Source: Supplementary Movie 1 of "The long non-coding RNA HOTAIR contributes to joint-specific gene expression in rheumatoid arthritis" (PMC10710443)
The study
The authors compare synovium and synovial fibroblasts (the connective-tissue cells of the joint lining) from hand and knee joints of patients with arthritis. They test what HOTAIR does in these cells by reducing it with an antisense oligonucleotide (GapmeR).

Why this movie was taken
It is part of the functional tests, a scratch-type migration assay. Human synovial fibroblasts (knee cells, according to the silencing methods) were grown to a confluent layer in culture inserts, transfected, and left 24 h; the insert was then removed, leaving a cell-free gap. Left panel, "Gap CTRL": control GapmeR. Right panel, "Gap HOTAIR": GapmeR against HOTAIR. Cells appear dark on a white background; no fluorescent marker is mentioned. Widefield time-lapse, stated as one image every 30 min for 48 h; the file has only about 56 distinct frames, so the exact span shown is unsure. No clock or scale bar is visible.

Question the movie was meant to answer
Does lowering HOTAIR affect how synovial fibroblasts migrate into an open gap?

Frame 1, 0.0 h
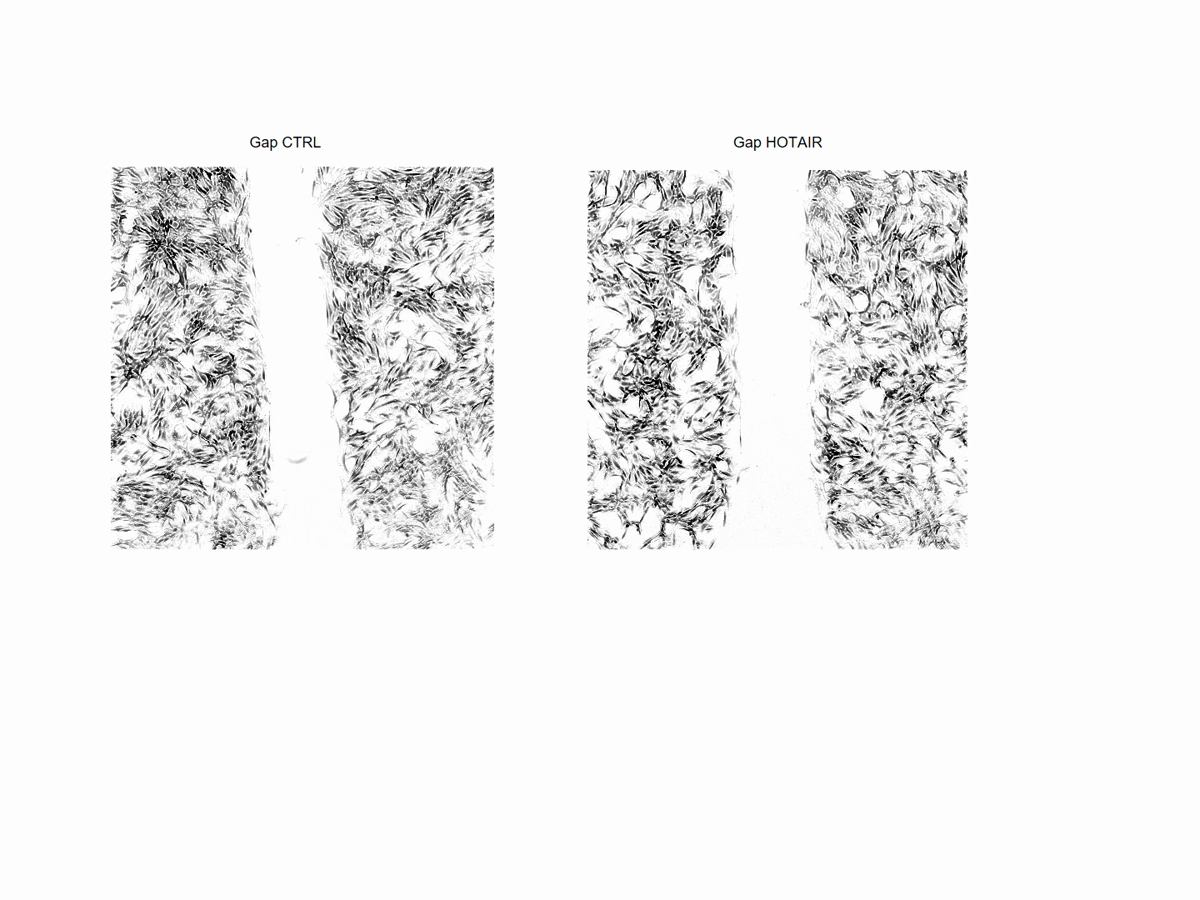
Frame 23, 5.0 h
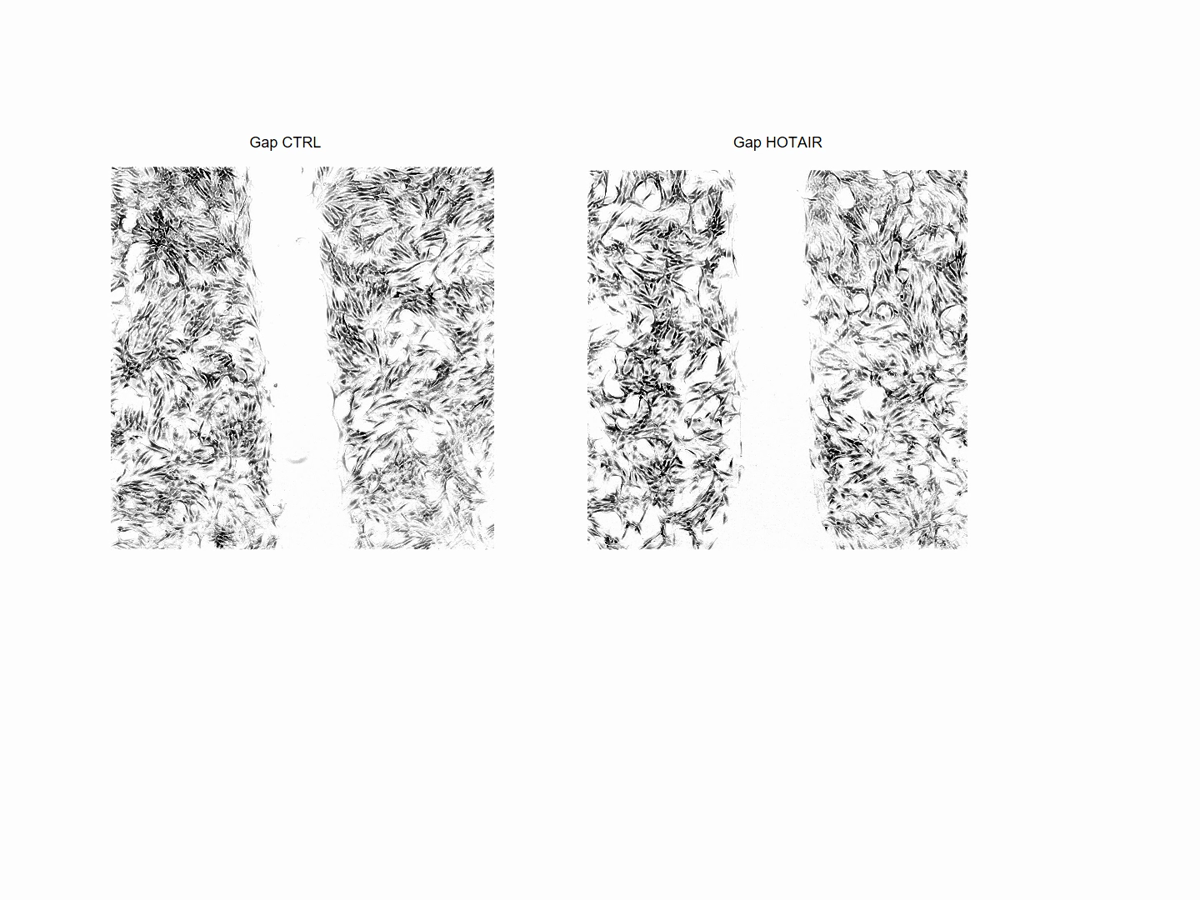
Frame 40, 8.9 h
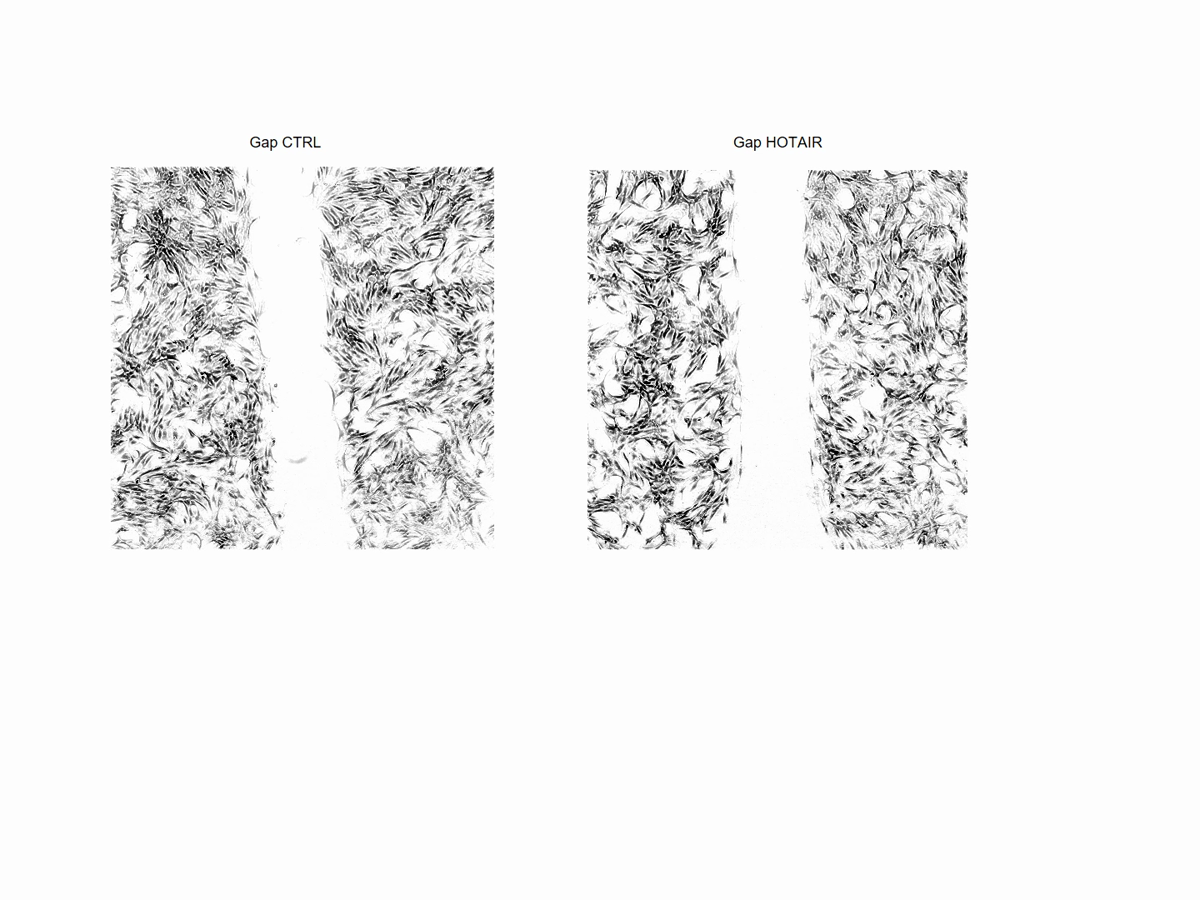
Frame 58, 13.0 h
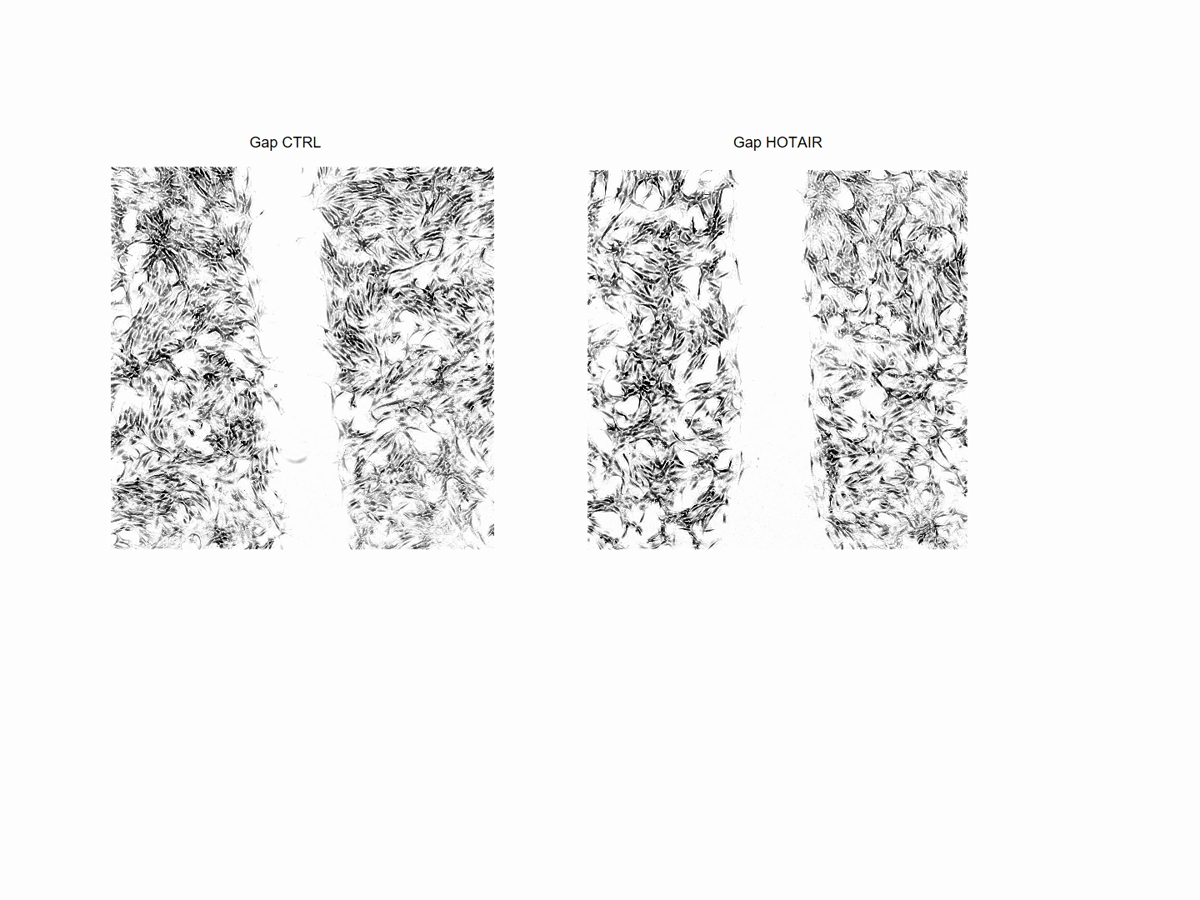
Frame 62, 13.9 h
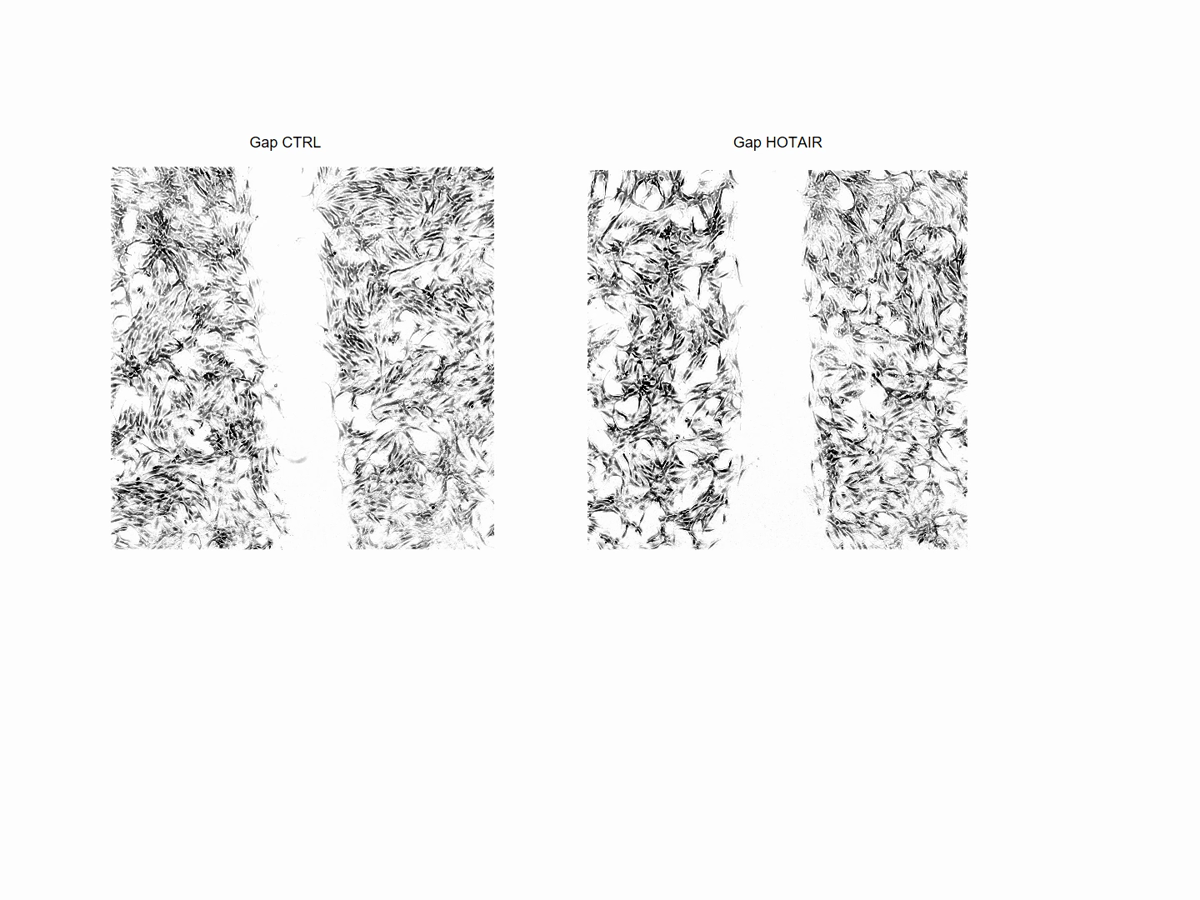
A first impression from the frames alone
HOTAIR-silenced fibroblast layer coarsens into cords around enlarging holes far more than the control. Both layers start close to 90% covered. By the end, silenced cells are gathered into dark cords around large open holes (earlier notes: cover falls to about 78%, against 86% in control, and hole area roughly doubles against a rise of about 40%). This resembles a dewetting or network-forming transition, in which contraction and cell-cell cohesion outweigh spreading on the substrate. It could be the primary knockdown phenotype, with weak gap entry as its consequence. Loss of cells, less spreading per cell, or the sparser texture of one silenced layer at the start could produce the same picture.

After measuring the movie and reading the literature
Fibroblast layers open holes, also in controls
Sheets of joint-lining fibroblasts gather into cords around growing holes over two days, but because one of the two control sheets does this about as strongly as both HOTAIR-silenced sheets, the movie does not show that silencing causes it.

The decisive count first: strong coarsening occurs in 2 of 2 HOTAIR-silenced layers and 1 of 2 control layers, in one movie. Replicate wells, nuclear counts, a second GapmeR and a myosin inhibitor would be needed to assign cause; none can be run here.

What is seen is real. Over the movie, spindle cells that began as a patchy, nearly confluent sheet draw into dark cords around rounded open areas. The left control layer does it too.

Measured layer by layer, hole area rose from 0.05 to 0.22 in control left, 0.09 to 0.13 in control right, 0.16 to 0.29 in HOTAIR left and 0.07 to 0.24 in HOTAIR right. Cover fell by 0.15, 0.02, 0.14 and 0.17. Pooling by panel reproduces the first reader's contrast (0.08 against 0.15), but one quiet control layer carries it. Control left shows no detectable difference in hole growth from either silenced layer, although the intervals are wide; the two control layers differ by 0.11 (CI 0.05 to 0.17). The measure recovers artificial holes in both control layers, and the quiet layer's sharp top third also fails to coarsen, so soft focus does not explain it.

Some results lean the other way. Silenced layers end with the most hole area, and total darkness falls about 6% in their panel while rising 8% in control. A tile regression gives a positive HOTAIR term. Supplementary Fig. S4b plots fewer proliferating cells after silencing, from very few samples. Less growth or some cell loss may therefore add to the holes in silenced layers. The sparse start could explain HOTAIR left but not HOTAIR right. Control left's holes grow most near the gap but also beyond 90 pixels, so emigration is not the whole cause there.

My account is that these layers cluster on their own, with large variation, and that any HOTAIR contribution is undecided. Contraction, cohesion and dewetting are inferred names for a shape change; none was tested. The nearest paper I opened describes contractility-driven holes and dewetting-like retraction in smooth muscle sheets, so little is new beyond another cell type.

The source paper reports less spreading and slower gap closure after silencing, which fits a HOTAIR contribution without showing one. Holes and cords are not mentioned or plotted in the text passages, Fig. 8 or supplementary captions I read. The useful next step is to measure hole area and nuclei in the authors' remaining scratch replicates, layer by layer.

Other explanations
1. HOTAIR silencing adds to coarsening, for example by reduced spreading: about 25%; can coexist with the main account. For: lower impedance in the paper's 'spreading' phase (Fig. 8b, n = 3, p<0.001); pooled cover contrast. Against: CL coarsens equally.

2. Cell loss, or less growth, in silenced layers: plausible contributor. For: mean darkness falls in HL (57.5 to 52.5) and slightly in HR (52.6 to 50.7) while CR rises (48.0 to 53.2); Supplementary Fig. S4b plots a lower proliferating fraction after silencing, by eye medians about 0.12 against 0.045, with very few samples. Against: Fig. 8c, described as no proliferation change, and caspase rises only with Fas ligand; isolated rounded blobs 0-3 in every layer, an insensitive count. Undecidable without nuclei.

3. Sparser start: may explain HL's high level (0.16 at start) but not HR. Tile correlation of growth with initial hole area -0.21 and with darkness 0.11.

4. Emigration into the gap: not the sole source in CL, where holes grow beyond 90 px from the gap too (0.074 to 0.198), although growth is largest nearest the gap (0.027 to 0.248), so it may contribute.

5. Focus or contrast: unlikely as main cause. Fixed-cover and blur tests keep the pattern. CR's lower third is softest at the start (sharpness 60, against 65-83 elsewhere in control), but its top third is sharp (75) and also does not coarsen.

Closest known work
Nearest opened: PMC10008632. Smooth muscle cell sheets on fibronectin-coated glass open holes through contractility and retract in a dewetting-like way; blebbistatin slows it. Same: spontaneous holes and retraction over about a day or more in mesenchymal cells. Differs: smooth muscle, sheet tear-off into 3D clusters; here pre-existing gaps enlarge and flat cords form, with no force test.

PMC13469578 (opened): model of spontaneous holes in epithelial monolayers without external force; epithelium, theory only.

PMC10710443 (source, opened): less spreading and gap closure after silencing, no layer texture.

Abstract openings only: PMC7675981 (mesothelioma aggregates by myosin II), PMC12524158 (lung fibroblast cords on Matrigel), PMC11941053 (HOTAIR called a driver of scleroderma fibroblast activation).

Left as new: only that synovial fibroblast layers can do this after transfection, a new example of a known behaviour.

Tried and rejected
Pooling by panel: gives a HOTAIR excess in cover loss but hides that CL matches HL and HR. Threshold, blur and fixed cover as cause of the pattern: rejected. Soft focus as the reason CR shows few holes: not sufficient. Gap emigration as sole source of CL holes: rejected. Autocorrelation length: short-range values rise in CL, HL and HR and little in CR, adding nothing. Rounded-cell count as death marker: too few. Tile regression: HOTAIR term +0.067, which goes against my reading, but tiles are not replicates and CL alone gives no difference. Restricting to tiles dense at the start: CL 0.162, CR 0.077, HL 0.131, HR 0.148, no separation of HOTAIR from CL.

